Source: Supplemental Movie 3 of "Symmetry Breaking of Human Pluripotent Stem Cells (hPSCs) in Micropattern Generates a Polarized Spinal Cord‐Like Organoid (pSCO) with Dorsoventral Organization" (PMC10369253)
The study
The authors grow human pluripotent stem cells on small circular Matrigel micropatterns, treat them for 3 days with SB431542 and CHIR99021 (caudal neural induction), then lift the colonies off and culture them in suspension to make spinal cord organoids.

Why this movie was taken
It follows a colony after it is lifted off the micropattern and placed in 3D culture in medium with bFGF. It is bright-field, with no fluorescent marker; darkness reflects only how light passes through the tissue. The cells are probably H9 embryonic stem cells and the pattern probably 350 µm wide; neither is stated for this movie. Two panels show consecutive periods and appear to play one after the other: left, 10 min to 5 h 20 min after detachment, one frame per 10 min; right, 5 h 20 min to 22 h 20 min, one frame per hour. Red triangles on the timeline mark the current time; the phase names there are the authors' labels. Black scale bar, length not given. No part of the tissue is labelled.

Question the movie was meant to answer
What, if anything, happens to the shape and appearance of the detached colony during the first day in suspension?

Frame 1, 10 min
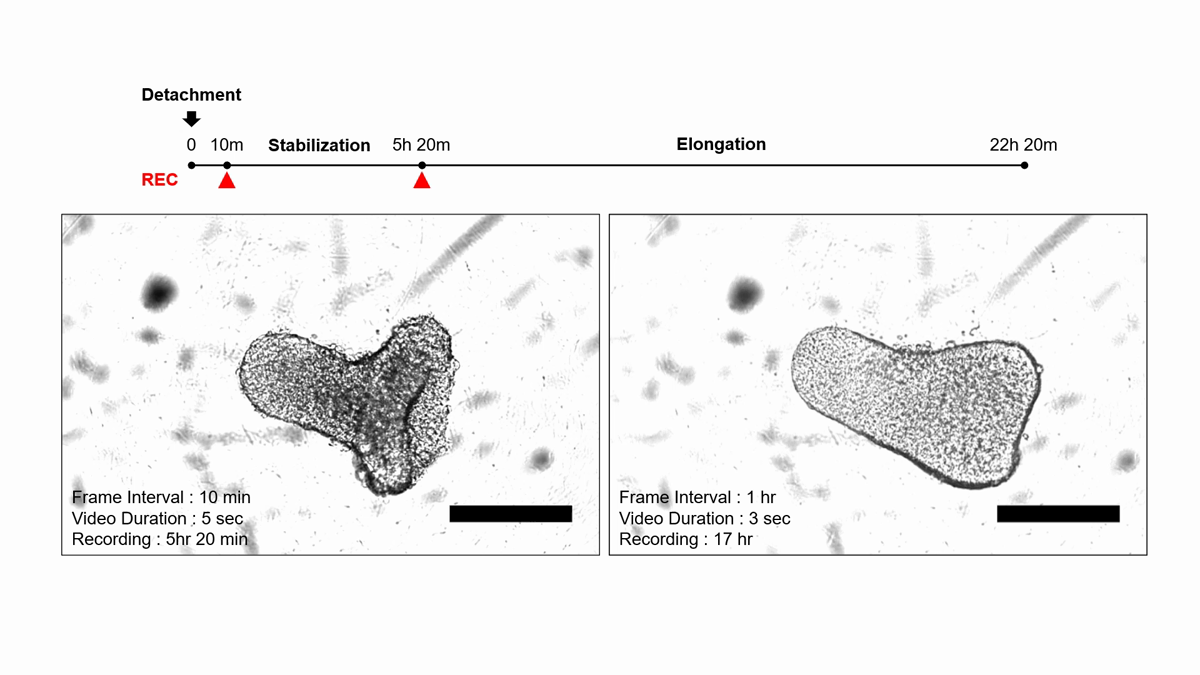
The system is a colony of human pluripotent stem cells pushed toward a caudal neural fate: SB431542 blocks Activin/Nodal/TGF-β signalling, while CHIR99021 activates Wnt signalling. In other work this pair of drugs yields caudal neural progenitors, which FGF2 then steers to caudal neuroepithelium (PMC5347855). Other imaging in this study shows that such colonies are no longer flat by day 3: a blunt outgrowth rises from a disc-shaped base. Detachment removes the Matrigel grip on that base, so the movie asks what shape the tissue adopts when mainly its own adhesion and contractility, with cell movement and growth, can set it.

Ten minutes after release, the colony is a crumpled, three-lobed piece rather than a disc. The smooth blunt lobe is probably the outgrowth lying on its side, and the folded, broad part the former base. A sharp dark crease and denser central bands suggest that part has folded over itself, since overlapping layers pass less light. Its ragged margin, with rounded cells or debris attached, fits recent mechanical disturbance. Recoil of a tensed base probably contributed, but lifting and handling could fold it too.

The second panel already shows the colony at a labelled 5 h 20 min: the crease is gone, the margin is smooth, and the tissue is a granular wedge with one narrower, paler end. The tissue therefore reorganises within hours while staying cohesive, and it is asymmetric before the labelled elongation phase; cell identities cannot be read here.

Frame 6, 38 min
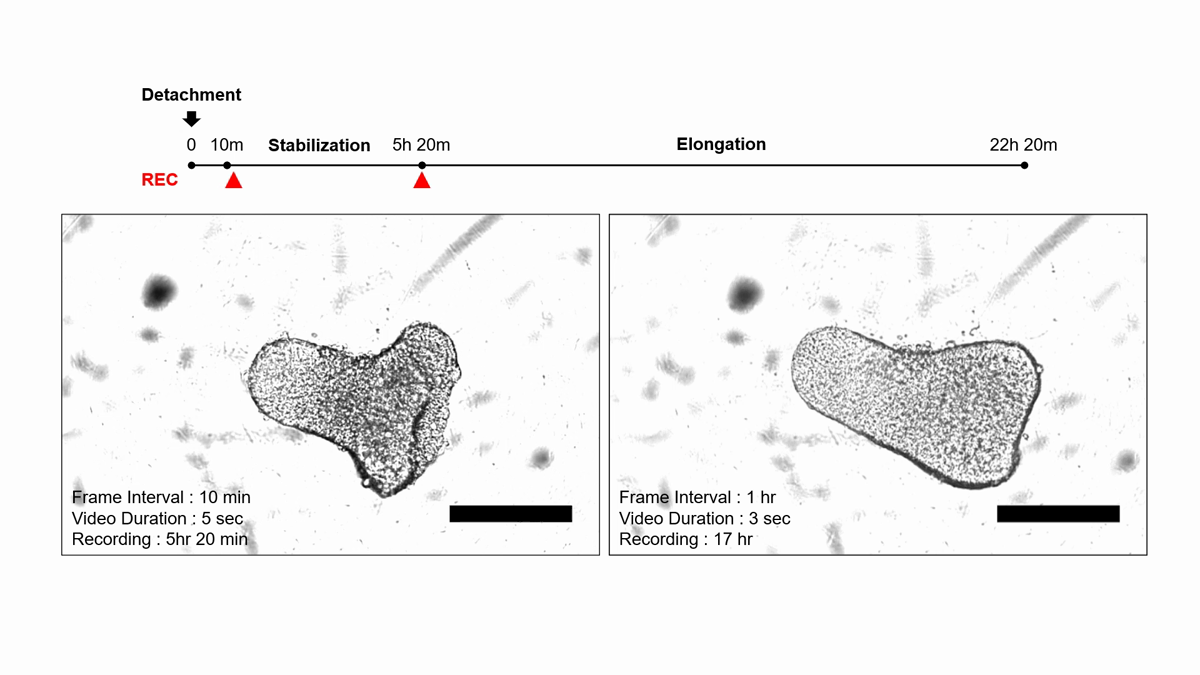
The colony is already relaxing from its crumpled state, with the fold beginning to open or merge into the tissue. The upper part of the crease has faded while the lower part remains sharp, and the flap beyond it has narrowed. The tissue also looks lighter, but fixed marks on the dish pale at the same time, so brighter imaging explains much of that and it is weak evidence for fewer overlapping layers. The three lobes persist, but the tissue between them is slightly fuller and much of the ragged margin is now a smoother, continuous edge.

This is one acquired frame, 10 min after the last and 20 min after release, too fast for cell division to explain. More likely, a cohesive tissue is relaxing elastically and viscously while cortical actomyosin and cadherin adhesion smooth its free edge, reducing exposed surface. Passive settling or tilting could also change the overlap. The colony's overall length changes little and, if anything, shortens slightly, so this is reshaping rather than elongation.

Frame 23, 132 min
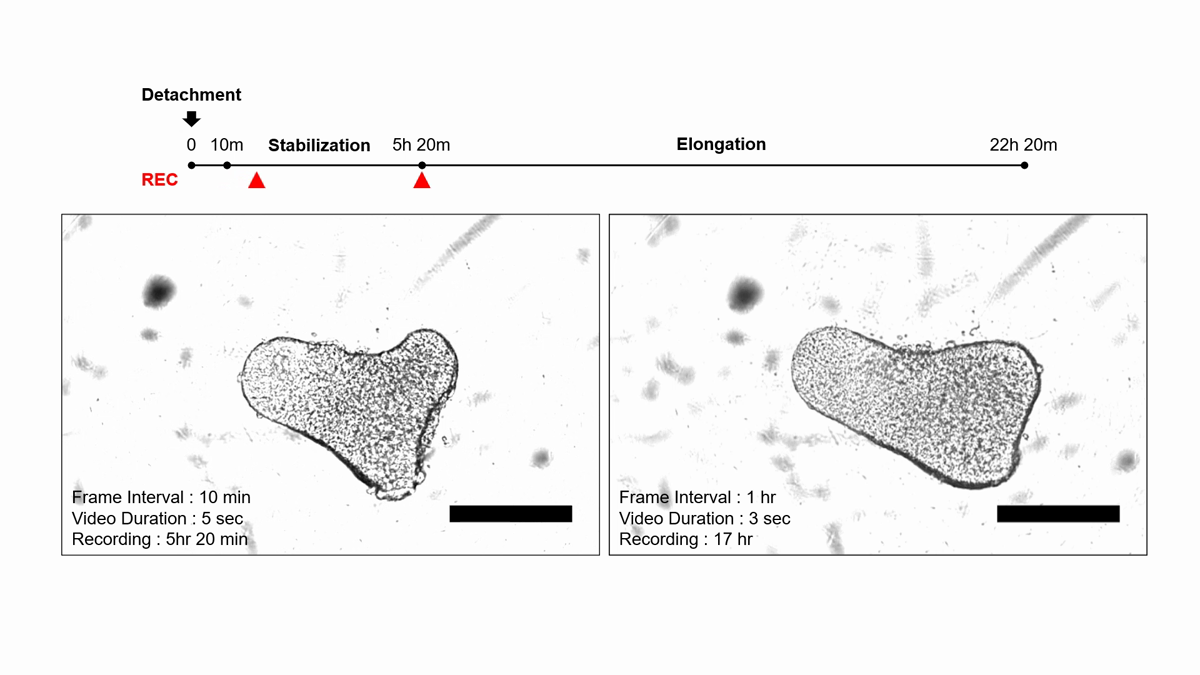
The colony is resolving its fold into a single continuous tissue. The lower crease travels outward as the flap beyond it narrows and draws in, leaving only a thin strip of cells outside one dark margin. The central bands give way to more even granularity, partly because the image itself brightens, and the lower lobe shifts toward the old fold. A layer is probably sliding or unrolling from under its neighbour, driven by stored bending stress and cortical actomyosin. Alternatively, the flap may be absorbed as touching surfaces adhere through cadherins. One focal plane cannot separate these, and tilt remains possible.

The opposite lobe extends slightly, but about 2% of extra length fits unfolding better than growth or directed elongation. Three blunt lobes persist, so the tissue has not rounded up as a simple liquid-like aggregate would. Rounded cells cling where the flap was and at the lower tip, perhaps damaged or loosely attached. These are four images taken 10 min apart, ending 60 min after release, so most of the unfolding takes about an hour, although it is not quite finished.

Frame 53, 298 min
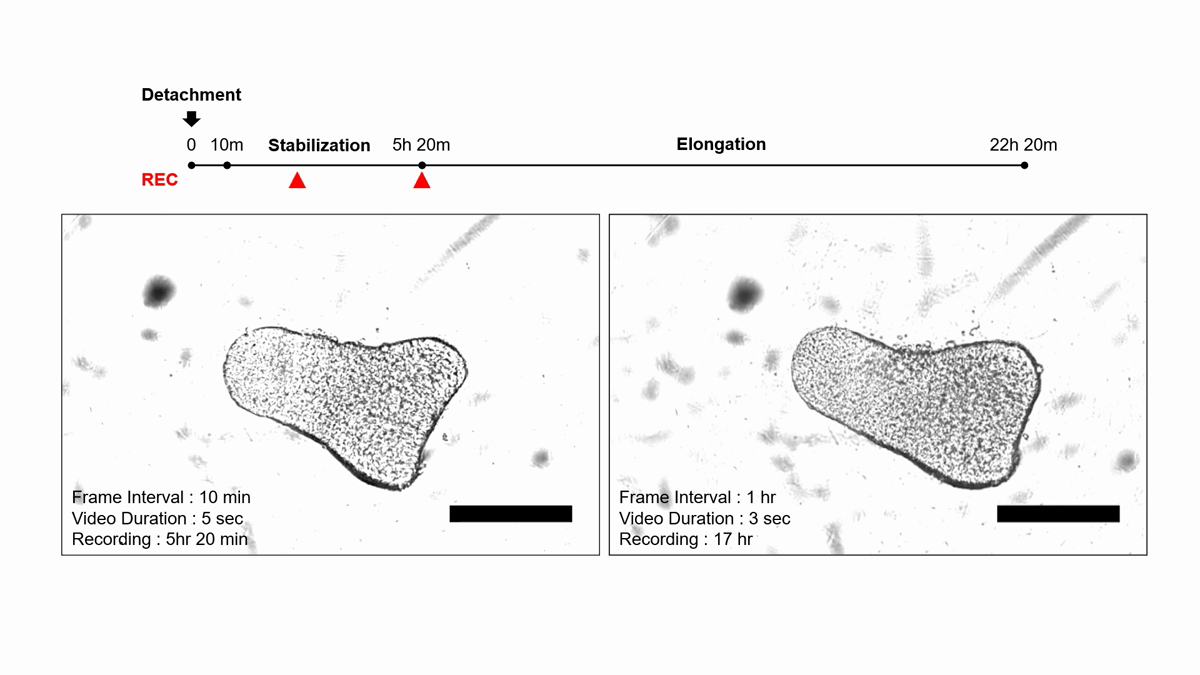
The colony is turning from three lobes into a smooth wedge with one blunt, narrower end and a broad two-cornered end. The last strip of the flap disappears within the first 10–20 min, leaving a single edge, so the unfolding finishes little more than an hour after release. The corner beside the old flap flattens quickly at first, then points outward as the concavities around it fill slowly. The lower tip narrows and juts briefly, then withdraws, and its ragged cells are shed or drawn in. Cortical actomyosin and cadherin adhesion probably pull in the most curved edges, while cells rearrange to relax stress.

Meanwhile the narrow end advances steadily, so the long axis gains about 11% and the projected area about 7%. The interval lasts 70 min, from 60 to 130 min after release, too short for division to explain most of that. The broad part pales clearly more than fixed marks on the dish do, which fits folded layers spreading out; the narrow end hardly pales beyond them. Tilt or focus could contribute, and directed cell intercalation is possible but untested here.

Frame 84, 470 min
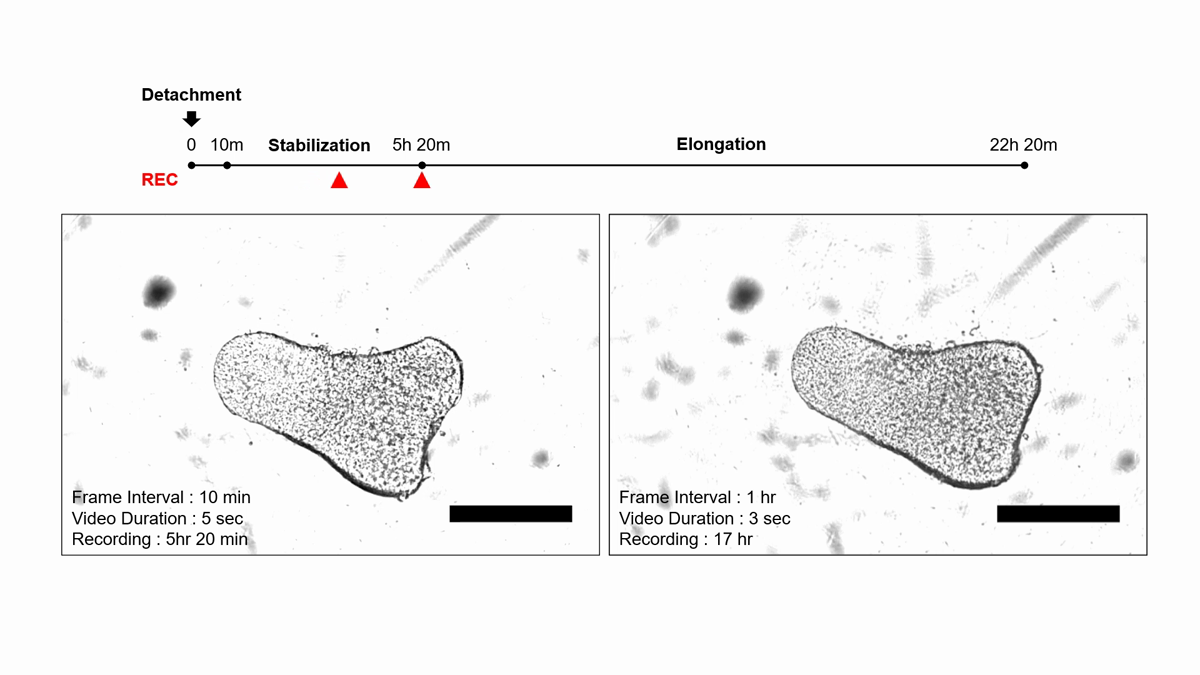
The colony is now reshaping mostly at its edges, while its lengthening slows. The narrow end still moves outward, but the broad end moves partly the same way, so some of this is drift of the whole tissue and the net gain is only about 2%, most of it in the first half hour of an interval running from 130 to 200 min after release. At the broad end, the pointed corner becomes a rounded lobe with a thicker dark rim. The margin between it and the lower tip, which had been filling in, now bends inward again. Cortical tension and cell adhesion probably round each lobe locally faster than cells can rearrange to fill the gaps between lobes. A turned or thickened rim, or slight tilt, could look similar.

A faint denser band across the narrow end fades, which fits residual overlap or buckling relaxing, though focus may contribute. Rounded cells gather along the inward-bending margin, perhaps extruded or damaged, without visible loss of cohesion.

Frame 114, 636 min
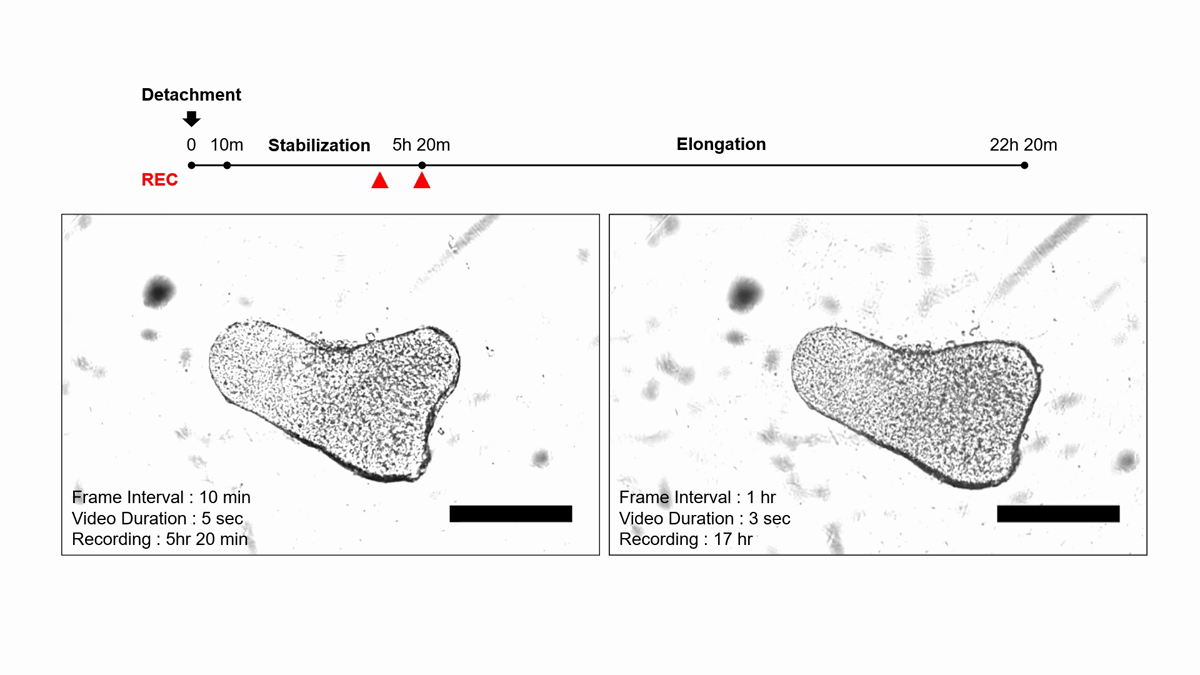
The colony has nearly stopped lengthening and is now mainly remodelling its margin. Its narrow end advances only slightly while the opposite lobe follows and the whole tissue shifts sideways, so most of this movement is drift or slight rotation. Overall length and width change by no more than about 2% over 70 min, from 200 to 270 min after release. This suggests that much of the earlier extension was recoil and unfolding that is now running down.

The lower lobe loses its ragged, pointed end and becomes blunter, leaving a small corner, while the long flank beside it straightens. Edge contractility and cell adhesion probably smooth these curves. The inward-bent margins persist and their rims darken, perhaps because tissue there thickens or curls, although tilt could do the same. In the upper bend, between the narrow end and the upper lobe, rounded cells collect into a denser row. They may be extruded or damaged cells, or loose ones caught in the hollow; their origin is not visible.

The narrow end stays paler than the body, which suggests thinner or less crowded tissue. That asymmetry does not by itself establish a head–tail axis.

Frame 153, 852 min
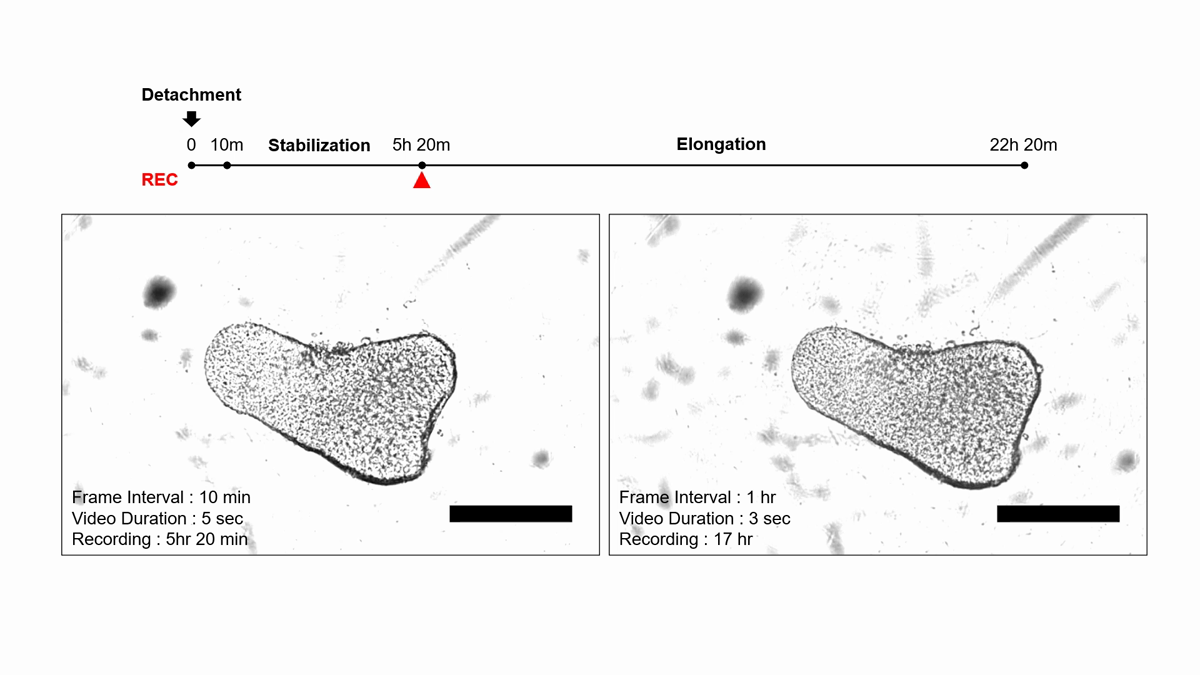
The colony ends its labelled stabilization phase still reshaping slowly at its margin, with almost no net lengthening. The narrow end and the opposite lobe both move a little toward the narrow-end side, so most of this is drift. Over 50 min, from 270 to 320 min after release, the upper lobe settles toward the lower one and the lower lobe's small corner rounds off. The bend between them opens slightly but remains. Cortical tension and adhesion probably still flatten these curves, limited by how slowly cells can exchange neighbours; slight tilt could add to it. Rounded cells keep collecting in the upper bend, which now holds a dark cluster of them, without visible loss of cohesion. They may be extruded or damaged, or loose cells swept into the hollow.

The second panel's opening colony does not quite match this one, although both are labelled 5 h 20 min. Its broad margin is straighter and its upper lobe lower, so it was probably recorded somewhat later, and the image is also darker overall, so brightness cannot be compared between panels.

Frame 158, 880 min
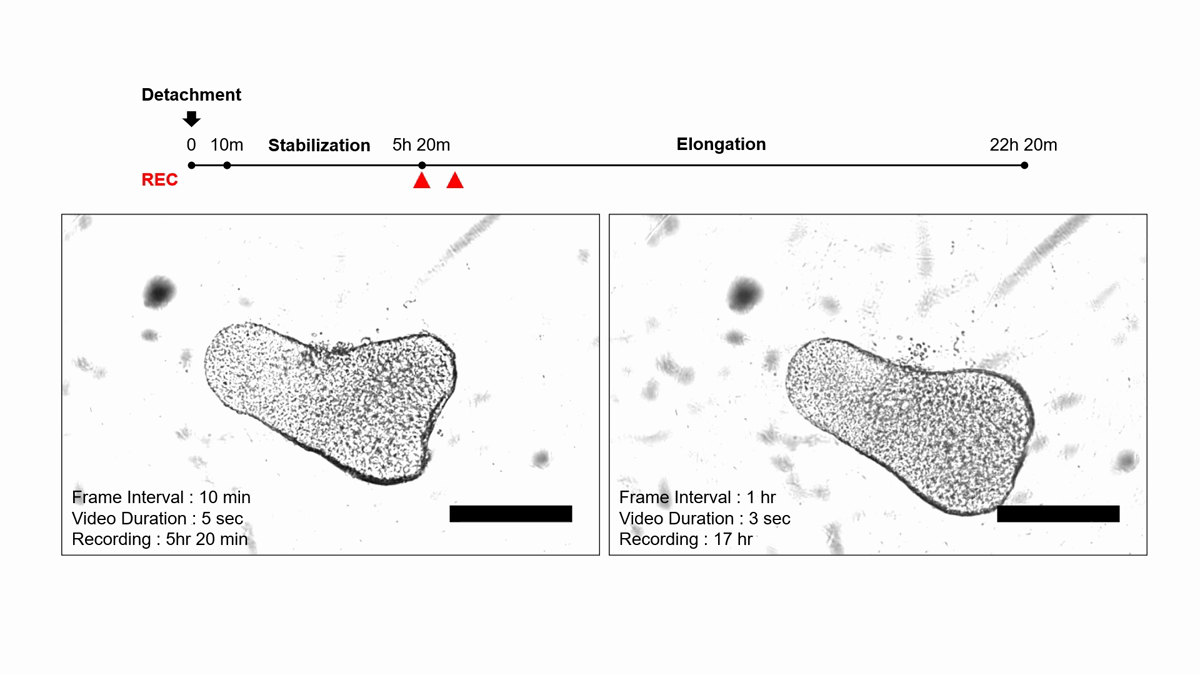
The colony is consolidating its broad end into a rounder head, giving a two-lobed wedge a more paddle-like outline. Over one acquired frame, an hour, the squared upper corner becomes a smooth curve with a thicker dark rim, the bend between the broad lobes largely flattens, and the long lower flank, nearly straight before, curves inward. Cortical tension and adhesion probably still smooth the corners. The new waist is harder to explain by edge smoothing alone: cells may be rearranging or contracting across it, but a slight roll of the tissue could also change this outline.

The whole colony shifts sideways, its broad end farther than its narrow end, so it also turns slightly. Its end-to-end length rises by only about 2%, as much as a slight roll could produce, so this step alone cannot show whether the labelled elongation has begun.

The rounded cells in the upper bend stay behind as the colony moves away, so at least many were loose or only weakly attached rather than part of the tissue.

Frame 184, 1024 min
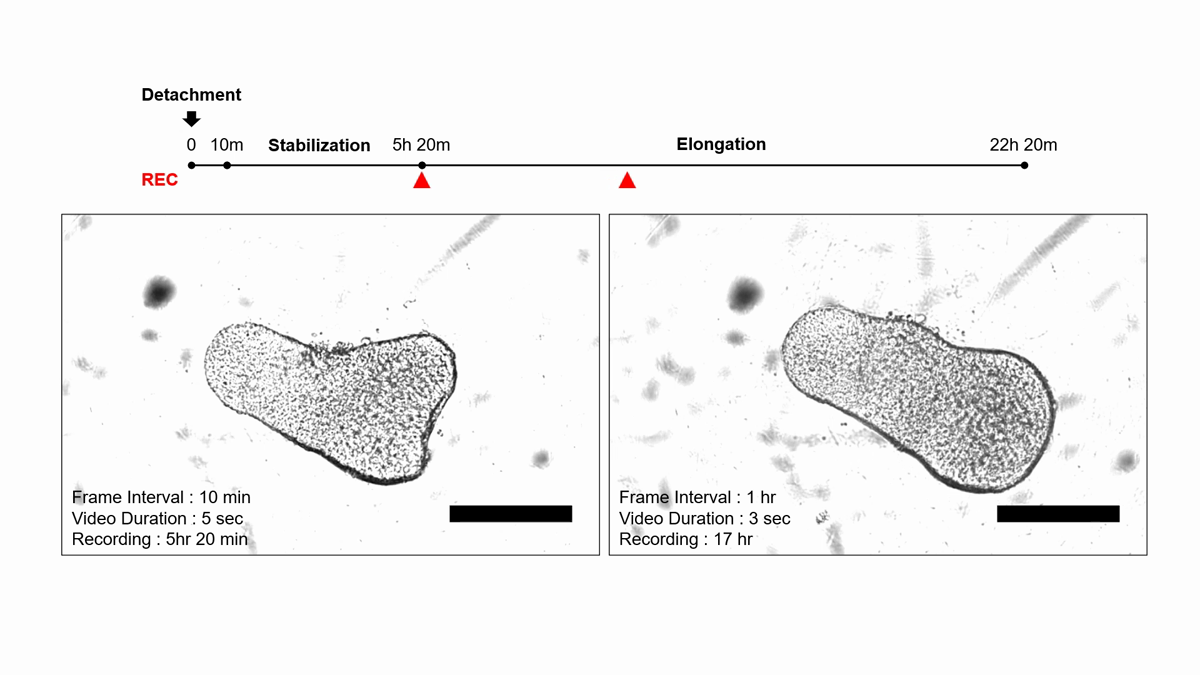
The colony now lengthens measurably and steadily. Over six hourly images, from 6 h 20 to 12 h 20 min after release, it gains about 11% end to end, nearly 2% each hour, more than drift or rotation would produce. If its cells double every 16–20 hours, as pluripotent cells often do, six hours of growth equal in all directions would add about 8% to every dimension. Instead the tissue puts its extra material unequally: the head does not widen, the waist beside it narrows slightly, and the narrow half widens by roughly 10–20%. Cells are therefore probably also rearranging or moving lengthwise, perhaps with residual relaxation; bFGF may support both growth and motility. No cells are tracked here, and a change in tilt could add apparent length.

The head's corners first round into one smooth cap, as expected from edge tension and adhesion. Later the mid-flank bulges, leaving a sharper notch beside the head, so curvature is not simply smoothing away. The tissue darkens, most in the head, while fixed marks on the dish do not, so it is probably thickening or crowding. The loose rounded cells meet the bulging flank and seem to be pushed ahead of it.

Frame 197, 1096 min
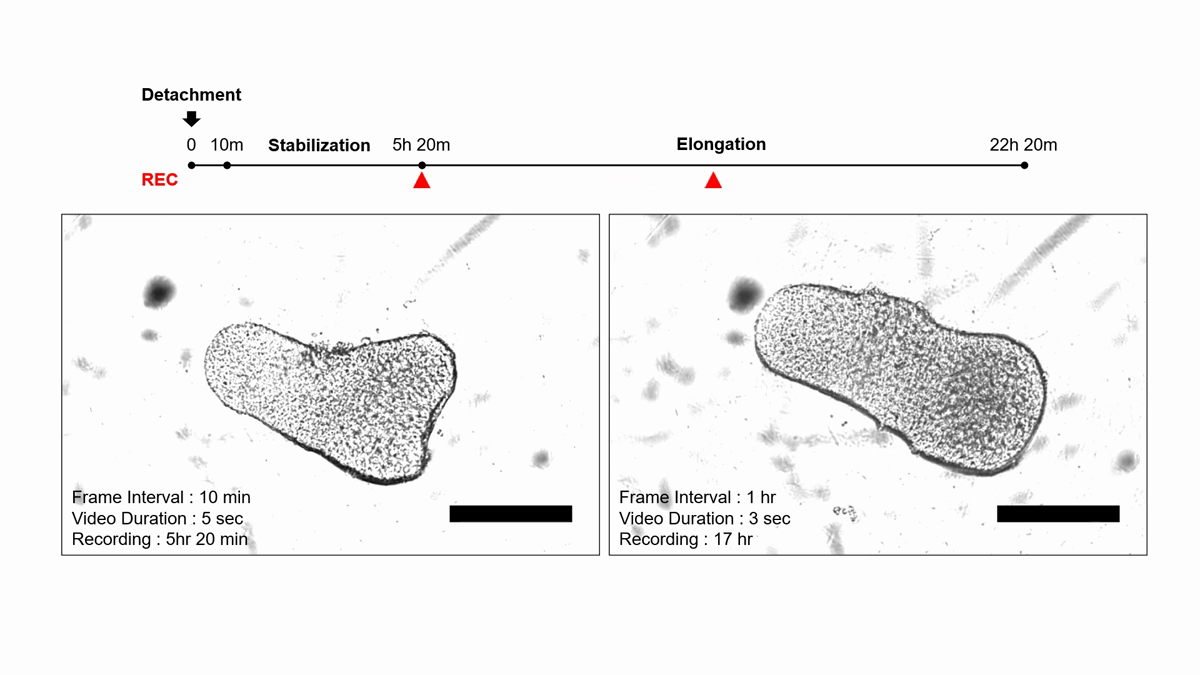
The colony keeps extending along its existing axis at an unchanged pace. Over three hourly images it gains about 6% end to end, while the head's width does not change and the narrow half fills only slightly. At the doubling time assumed before, proliferation could supply about 12% more volume over this time. Growth equal in all directions would lengthen each dimension by only about 4%, so division may supply material while lengthwise cell movement or intercalation directs it. Changing tilt remains possible.

The whole tissue also drifts toward its narrow end and sideways, mostly late in the interval. The head becomes blunter and darker at its centre, suggesting thickening or crowding there. Small steps sharpen along the lower flank opposite the notch, perhaps buckles or local contraction that edge tension has not smoothed.

The bulging flank advances over the place where many of the rounded cells lay, and only some remain visible along its edge. Those still in view may be attached to the margin, while the rest are probably beneath the tissue.

